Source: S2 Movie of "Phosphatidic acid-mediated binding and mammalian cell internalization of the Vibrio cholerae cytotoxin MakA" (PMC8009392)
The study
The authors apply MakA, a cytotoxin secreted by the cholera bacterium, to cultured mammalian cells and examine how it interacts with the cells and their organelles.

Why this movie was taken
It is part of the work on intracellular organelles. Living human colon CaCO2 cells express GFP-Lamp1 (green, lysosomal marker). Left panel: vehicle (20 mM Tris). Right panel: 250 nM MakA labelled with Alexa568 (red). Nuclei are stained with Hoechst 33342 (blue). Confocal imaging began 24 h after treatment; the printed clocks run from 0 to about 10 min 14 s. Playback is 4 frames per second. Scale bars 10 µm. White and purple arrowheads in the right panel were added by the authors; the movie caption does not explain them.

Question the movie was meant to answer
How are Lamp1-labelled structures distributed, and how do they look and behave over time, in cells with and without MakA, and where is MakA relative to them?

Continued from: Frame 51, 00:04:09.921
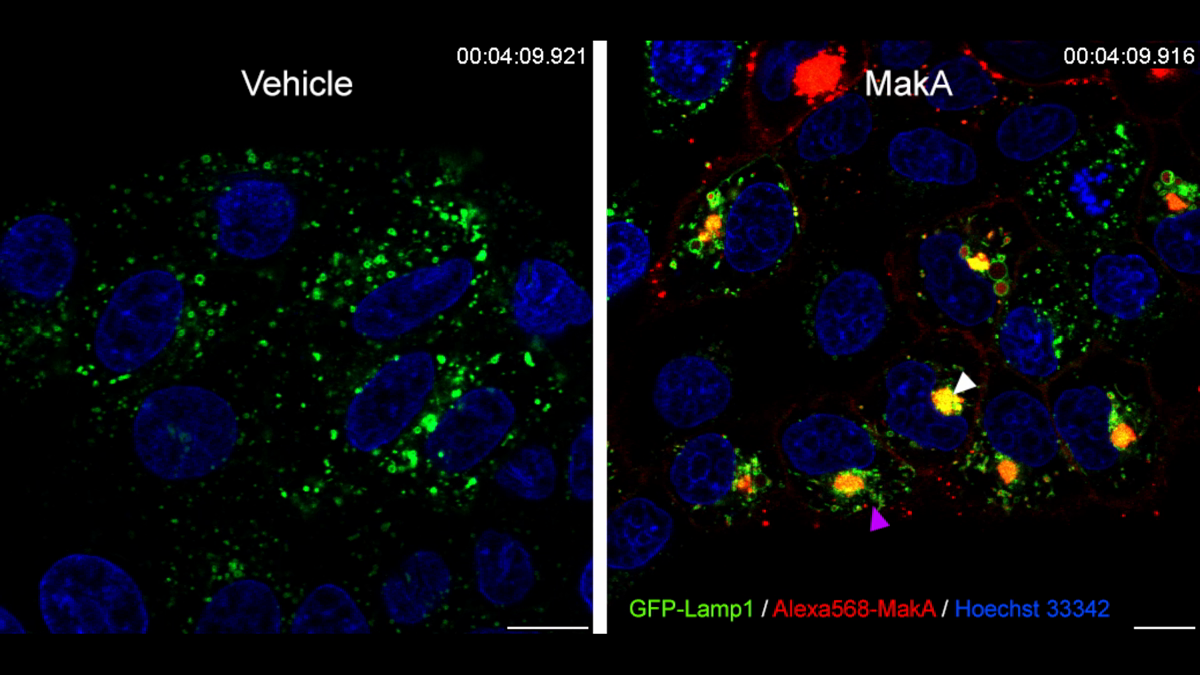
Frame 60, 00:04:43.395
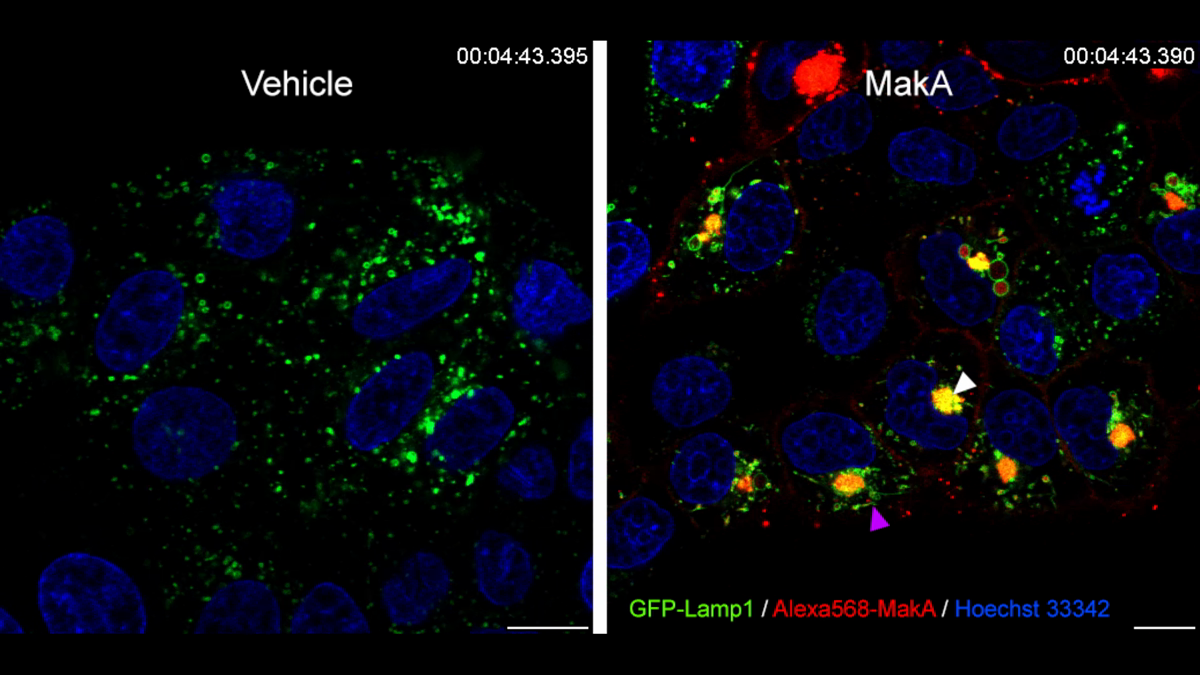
Toxin-loaded endolysosomes in the central MakA-treated cell outlast the membrane traffic around them. The ring that had looked narrower stands out again by 4:43, so all three enlarged rings show Lamp1 around MakA signal; its earlier change was probably focus or orientation rather than loss. The largest has slowly widened to about 3.4 µm from 3.1 µm at the start, by modest swelling or by being cut nearer its middle. A small MakA-bearing body above the mass now trails a Lamp1 tail. Fine tubules again spread from the purple-arrowhead mass, and the long, thin one in the edge cell still arcs over its nucleus, some four minutes after it first extended. Such a tubule is probably held under tension by motors or anchored at its tip, while the toxin cores stay put.

Vehicle lysosomes beyond the elongated nucleus's tip draw together by 4:23, then spread into finer puncta by 4:43. Between the neighbouring nuclei, the upper puncta gather and then partly disperse, and the group just below those nuclei loosens. Even the long-lived lower clump now looks smaller and more divided, so it is probably a changing group of tethered lysosomes, though some may have left the section. The mitotic chromosomes remain condensed.

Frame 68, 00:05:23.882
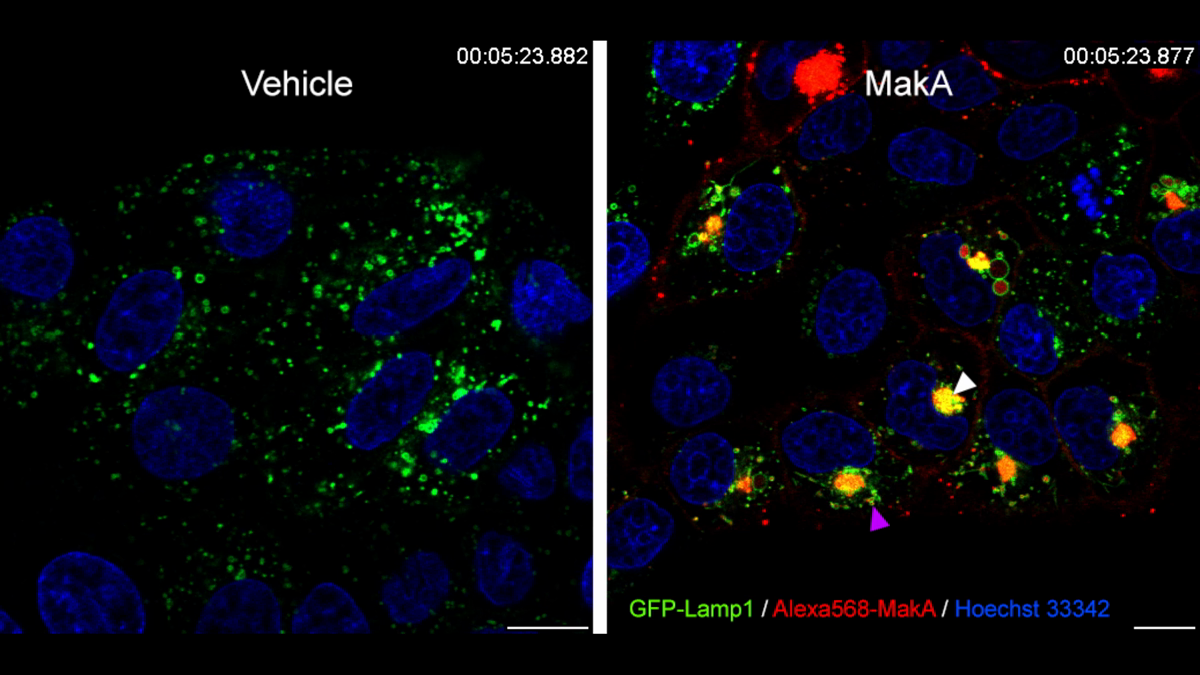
Vehicle lysosomes regroup and disperse again over this interval. By 5:10 they form a dense streak running toward the elongated nucleus's tip, while small puncta line up in a curved file along that nucleus's flank; by 5:23 the streak has broken into clumps and the file is gone. A file that forms and vanishes where an elongated Lamp1 profile lay earlier probably marks a microtubule track that lysosomes use repeatedly, although the track itself is unlabelled. Between the two neighbouring nuclei, the lower clump is compact again, so its apparent division at 4:43 was temporary or a focus effect, and tethering or crowding there still outlasts most other contacts.

In MakA-treated cells, the toxin cores and the central cell's MakA-containing rings persist. The long tubule in the edge cell still reaches over the nucleus, and a fine one still runs out beside the purple-arrowhead mass, so these extensions are stable for minutes. In the central cell, a small MakA-bearing body draws out a Lamp1 tail several micrometres long by 5:23, with the toxin left in the body rather than the tail. This separates membrane from content, as sorting or recycling tubules would. The mitotic chromosomes remain condensed, with no clear progression.

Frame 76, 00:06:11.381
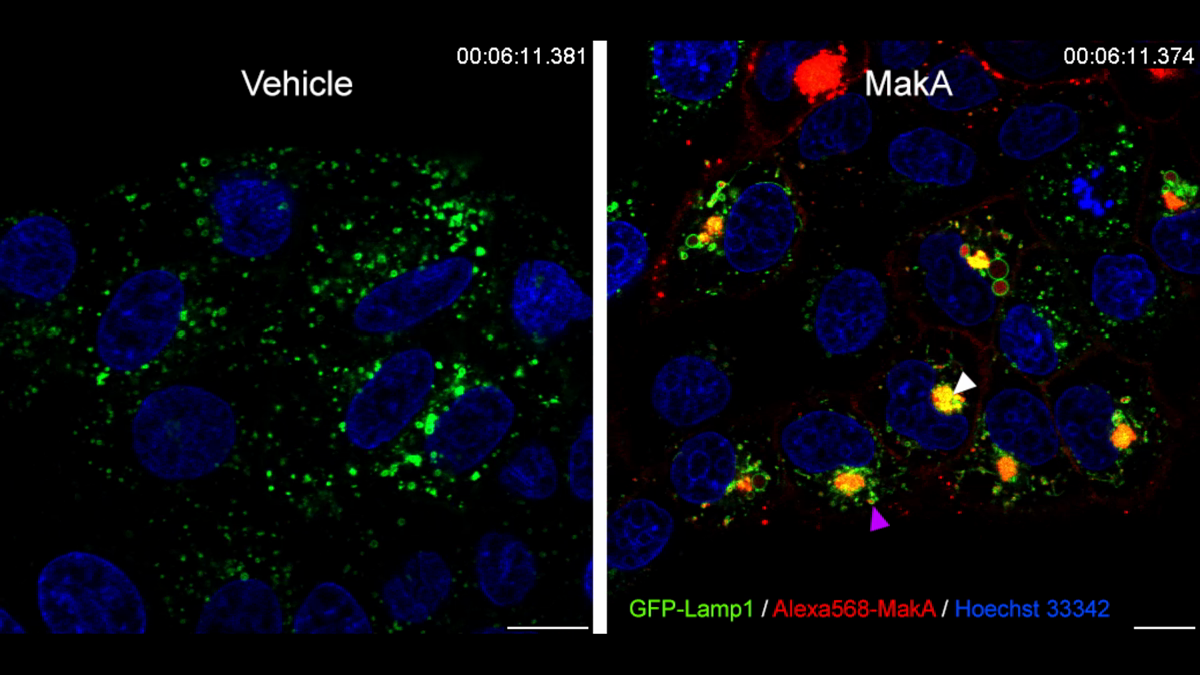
Vehicle lysosomes keep turning over their contacts at different rates. By 5:44 short elongated Lamp1 profiles appear between the elongated nucleus and its upper neighbour, probably lysosomes stretched or smeared by motion along tracks, and by 6:11 they are gone. The knot beyond the elongated nucleus's tip has loosened into smaller rings and puncta. Between the two neighbouring nuclei, a bright elongated body breaks into separate puncta or leaves the section, while the lower clump persists once more and puncta just below these nuclei gather into a brighter group.

In MakA-treated cells, the toxin cores and the central cell's MakA-containing rings hold. MakA-filled rings also remain beside the masses in the far-side and edge cells, where they have been since the start, and in the cell beside the purple-arrowhead cell, so such enlarged endolysosomes are shared among responding cells. The edge cell's long tubule, steady for about five minutes, has shortened by 6:11 and ends in a bead, which fits retraction, though its tip may have left the section. Fine tubules again surround the purple-arrowhead mass, so this membrane still remodels. The mitotic chromosomes show no clear progression.

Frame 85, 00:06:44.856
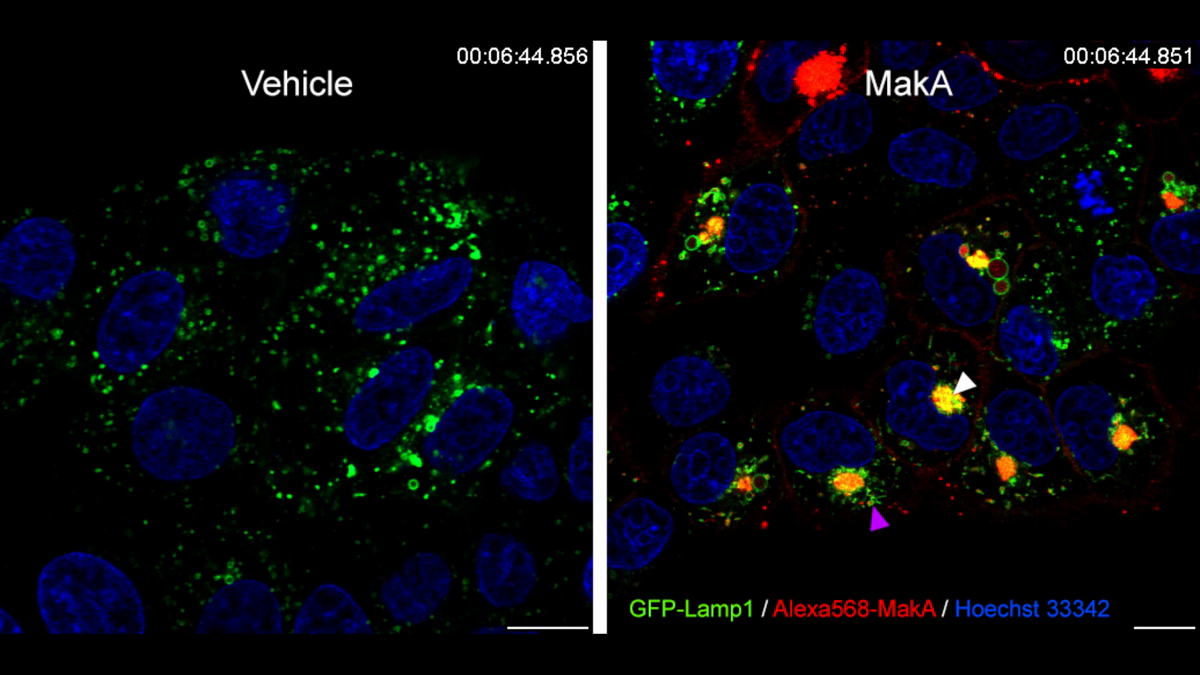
Two touching endolysosomes in the central MakA-treated cell appear to share their contents. Over about half a minute up to 6:44, MakA signal inside the smaller far-side ring falls by roughly 40% while that in the larger ring pressed against it rises by more than half. Both keep their own Lamp1 outlines and sizes, and focus stays steady, so bleaching or a focal shift does not explain opposite changes. Luminal toxin probably passed through a narrow opening between them. Late endosomes and lysosomes are known to exchange content this way without full merger (PMC8186482), although the pore itself cannot be seen. This strengthens the reading that some MakA is free in the lumen. The toxin cores stay anchored, and rings in the far-side cell and beside another mass keep their MakA. The edge cell's long tubule has faded to a trace. The mitotic chromosomes look narrower, but an earlier compaction reversed.

Single vehicle lysosomes can stay put while their neighbours move on. A well-defined Lamp1 ring, under 1 µm across, appears just below the two neighbouring nuclei by 6:24 and is still there at 6:44, so it was probably tethered or pausing in the section. The lower clump between those nuclei also persists, and the Lamp1 body keeps its place against the elongated nucleus's tip.

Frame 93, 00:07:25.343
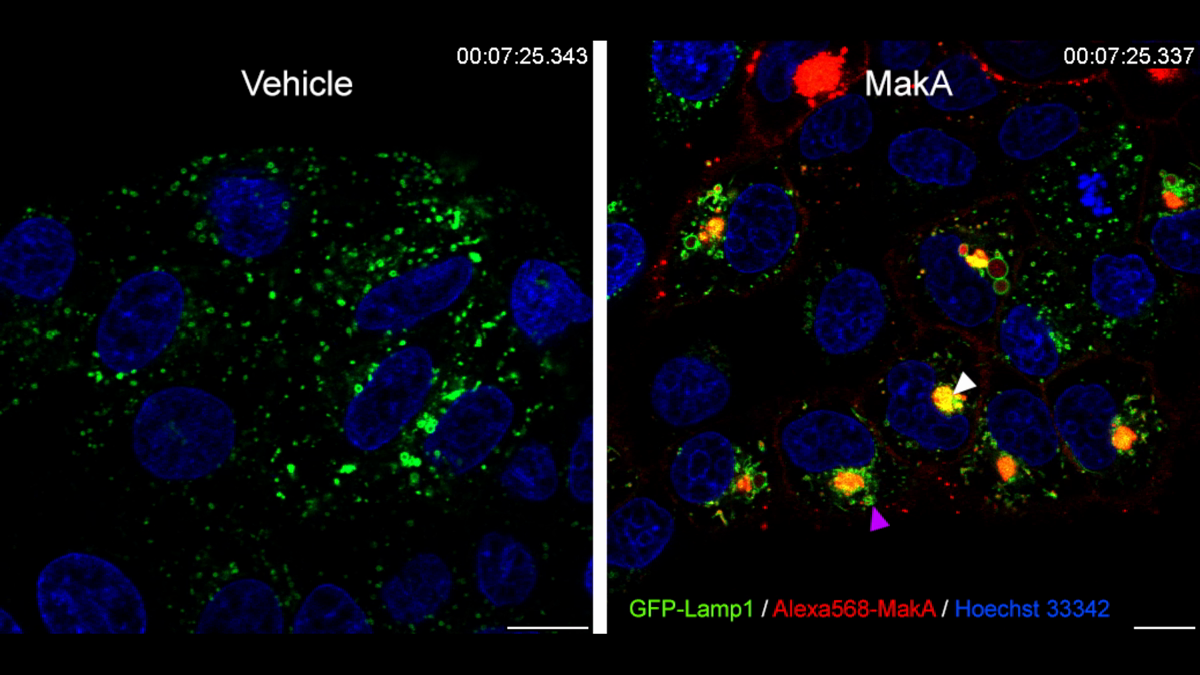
Vehicle lysosomes gather and come apart at neighbouring sites, and the resting ring noted earlier now has company. By 7:12 several Lamp1 bodies sit close above it just below the two neighbouring nuclei, and by 7:25 they form a tight cluster of small rings while the original ring, dimmer, still lies beneath them. Lysosomes probably docked there, but I cannot tell tethering from the start of fusion. The lower clump between the nuclei also resolves into several small rings, supporting a group of tethered organelles rather than one large body, though a slight focal shift probably helps. Beyond the elongated nucleus's tip, the knot loosens into fine puncta, while the body against the tip stays.

In MakA-treated cells, the toxin cores hold, and the central cell's two touching rings reach equal MakA levels by 7:12 and stay equal at 7:25. The smaller ring has lost about half its signal and the larger has gained about twofold, close to what mixing between spheres of these sizes would give. They have not merged into one, so the contact resembles partial rather than full fusion. The fine profiles radiating from the purple-arrowhead mass are less distinct, and a small Lamp1 ring lies near the arrowhead. The mitotic cell has not visibly progressed.

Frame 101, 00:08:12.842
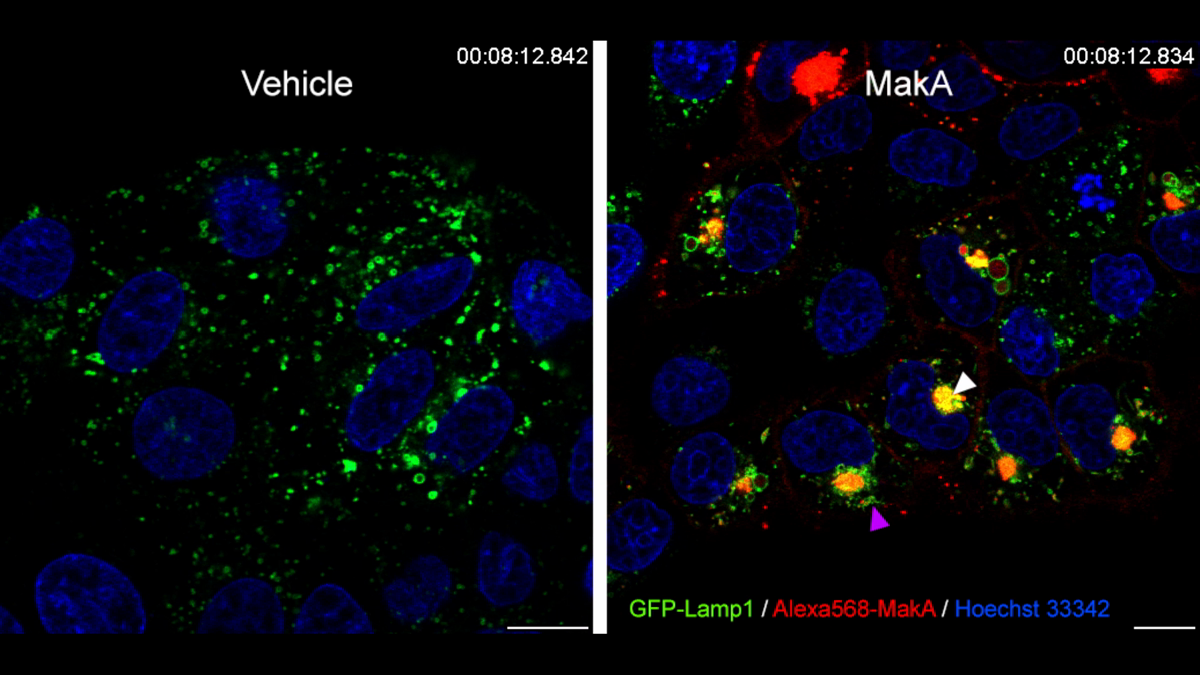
Vehicle lysosomes again use the route along the elongated nucleus's lower flank: by 7:45 a thin, beaded Lamp1 file runs from near its tip toward the neighbouring nuclei, and by 8:12 it has given way to a few separate, brighter bodies spaced along the same line. Its return to the same region fits lysosomes sharing a microtubule track, though the beads could also be a tubule breaking up. The lower clump between those nuclei, until now the longest-lived contact, shrinks and shows one distinct ring by 8:12, so even this group is probably only loosely tethered, unless members left the section. The cluster just below also loosens without visibly yielding a larger organelle, which favours docking over fusion. The single ring beneath it is sharp again, and another against the left neighbour's flank stays put throughout.

In MakA-treated cells, the toxin cores persist, and the central cell's two touching rings remain separate with matched MakA levels, so the exchange has lasted and not reversed. Short, curved Lamp1 profiles again surround the purple-arrowhead mass. The mitotic chromosomes rearrange from a long, bent line into a shorter, more open figure without spreading further overall. This could be chromosomes shifting on the spindle or the whole plate turning.

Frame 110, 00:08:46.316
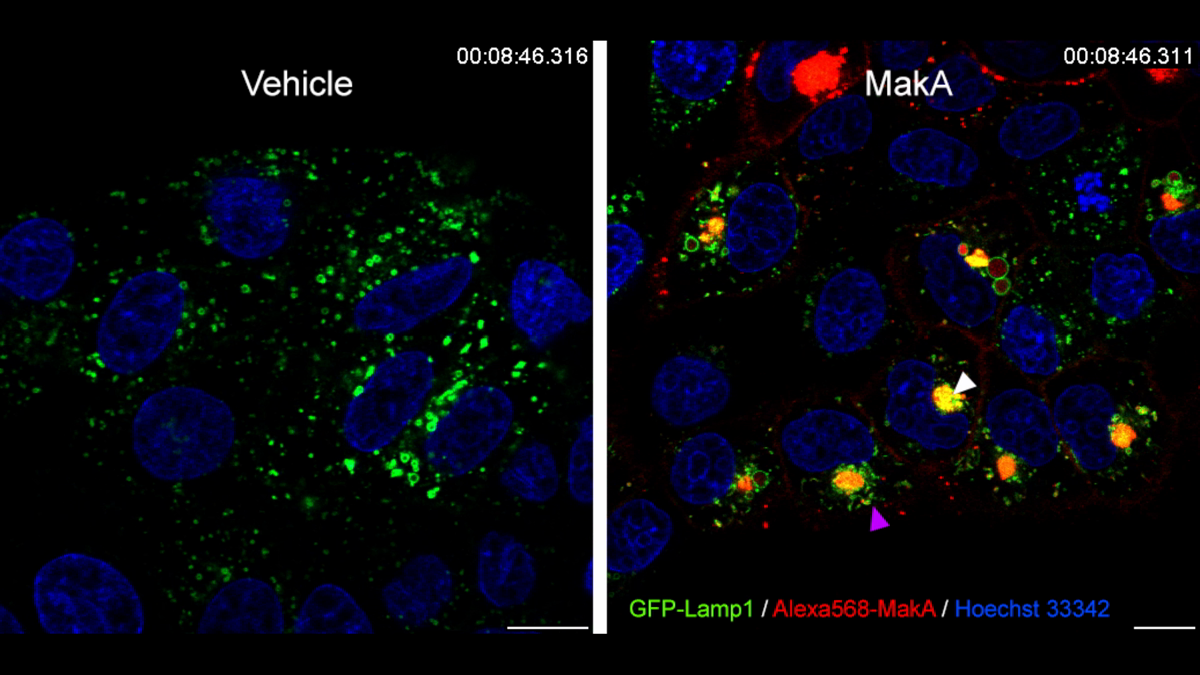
Vehicle lysosomes replenish the gap between the two neighbouring nuclei. Lamp1 signal there had dropped by about a third by 8:12; a streak of Lamp1 bodies appears by 8:26 at the upper end of the gap, and by 8:46 a file of bright bodies and small rings runs through it, with a cluster of rings just below. The beaded arc above the right-hand nucleus fades over the same period, so some lysosomes may have moved inward, though others may have entered the section. Individual contacts are loose, but the site keeps attracting lysosomes, which better fits microtubules converging there than lasting tethers. The knot beyond the elongated nucleus's tip thins into fine puncta, while the body against the tip stays.

In MakA-treated cells, the toxin cores and the central cell's MakA-filled rings persist. The far-side cell's large MakA-filled ring is joined by smaller Lamp1 rings and bodies beside its mass, where membrane still remodels. The mitotic chromosomes have stayed in a tighter group since 7:12, tighter than at the start, which hints at stragglers being drawn in, though a turning plate would look similar.

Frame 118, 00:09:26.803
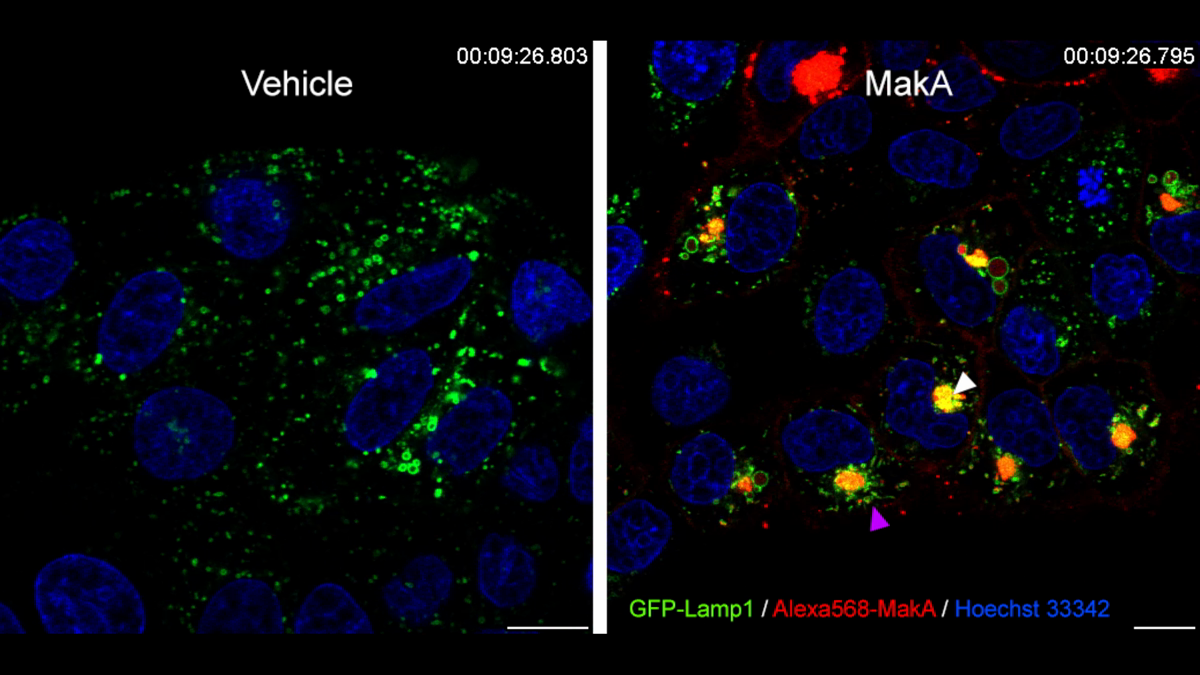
Vehicle lysosomes now spread upward from the gap between the two neighbouring nuclei. By 9:13 the dense file there has thinned and bright bodies line up above it, and by 9:26 slender, beaded Lamp1 profiles reach toward the elongated nucleus's flank. This fits lysosomes leaving the gap along a shared track, so the region probably acts as a hub with traffic both ways, though I cannot match individual organelles across the 27-second step. The rings just below the nuclei pack into a tight group without an obvious larger product, which again favours docking over fusion. Small rings remain spread along the elongated nucleus's upper flank, and the body at its tip still has not moved.

In MakA-treated cells, the toxin cores and the central cell's two far-side MakA-filled rings persist. Fine Lamp1 profiles again radiate from the purple-arrowhead mass, so membrane remodelling continues around retained toxin. The mitotic chromosomes draw closer together, into a compact block with few outliers. This fits chromosomes gathering toward the metaphase plate, although rotation of the plate could give the same view.

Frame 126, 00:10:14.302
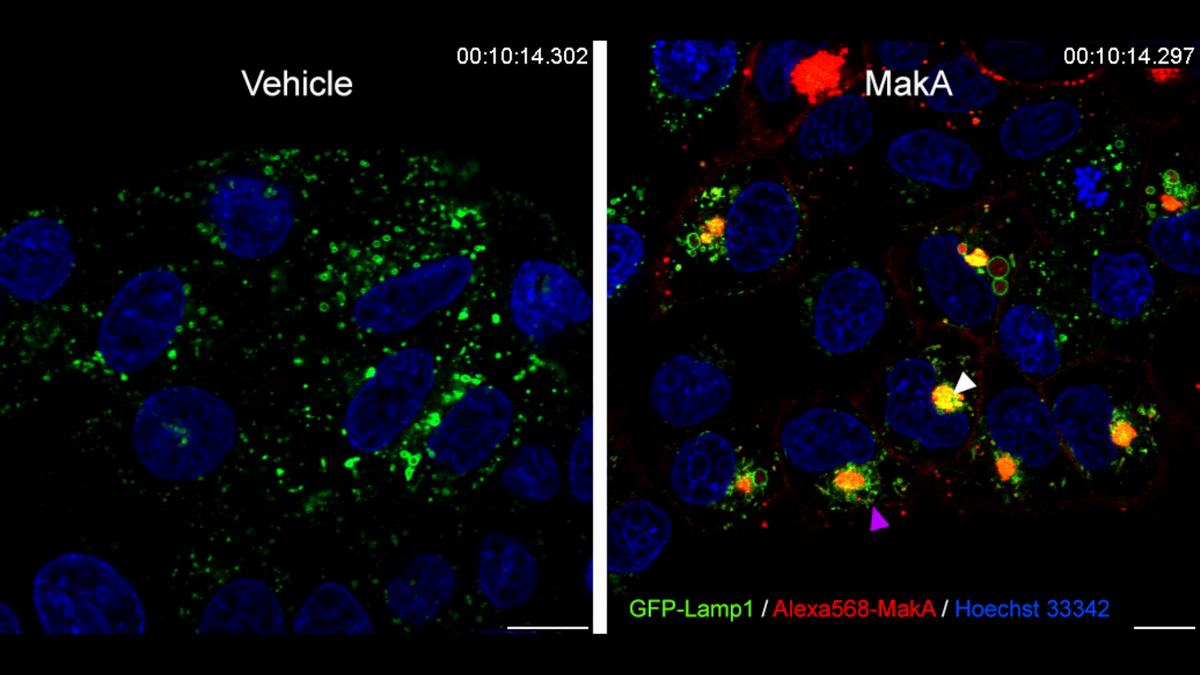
Vehicle lysosomes swing back into the gap between the two neighbouring nuclei, then begin to loosen again. By 9:47 the bright bodies lined up above the gap have given way to smaller puncta while a dense Lamp1 clump fills its upper end; by 10:14 that clump is thinner and more divided. This supports a hub with traffic both ways, probably on converging microtubules. The body at the elongated nucleus's tip, in place since 4:09, is gone by 9:47, so it was a pause of about five minutes, not a fixed attachment, unless it left the section. The rings below the gap last to 9:47, then look elongated and irregular, from deformation, contact or motion.

In MakA-treated cells, the toxin cores and the central cell's two far-side MakA-filled rings last to the end, still separate and still matched in MakA, while rings beside the edge and far-side cells' masses rearrange. Over ten minutes, MakA thus stays in stable juxtanuclear stores amid active Lamp1 membrane, with no visible clearance. The mitotic chromosomes never separate, but they end in a tighter group than they began, their spread down from about 2.6 to 2.1 µm. That fits late gathering onto the metaphase plate or a turned plate, and the window is too short to infer arrest.

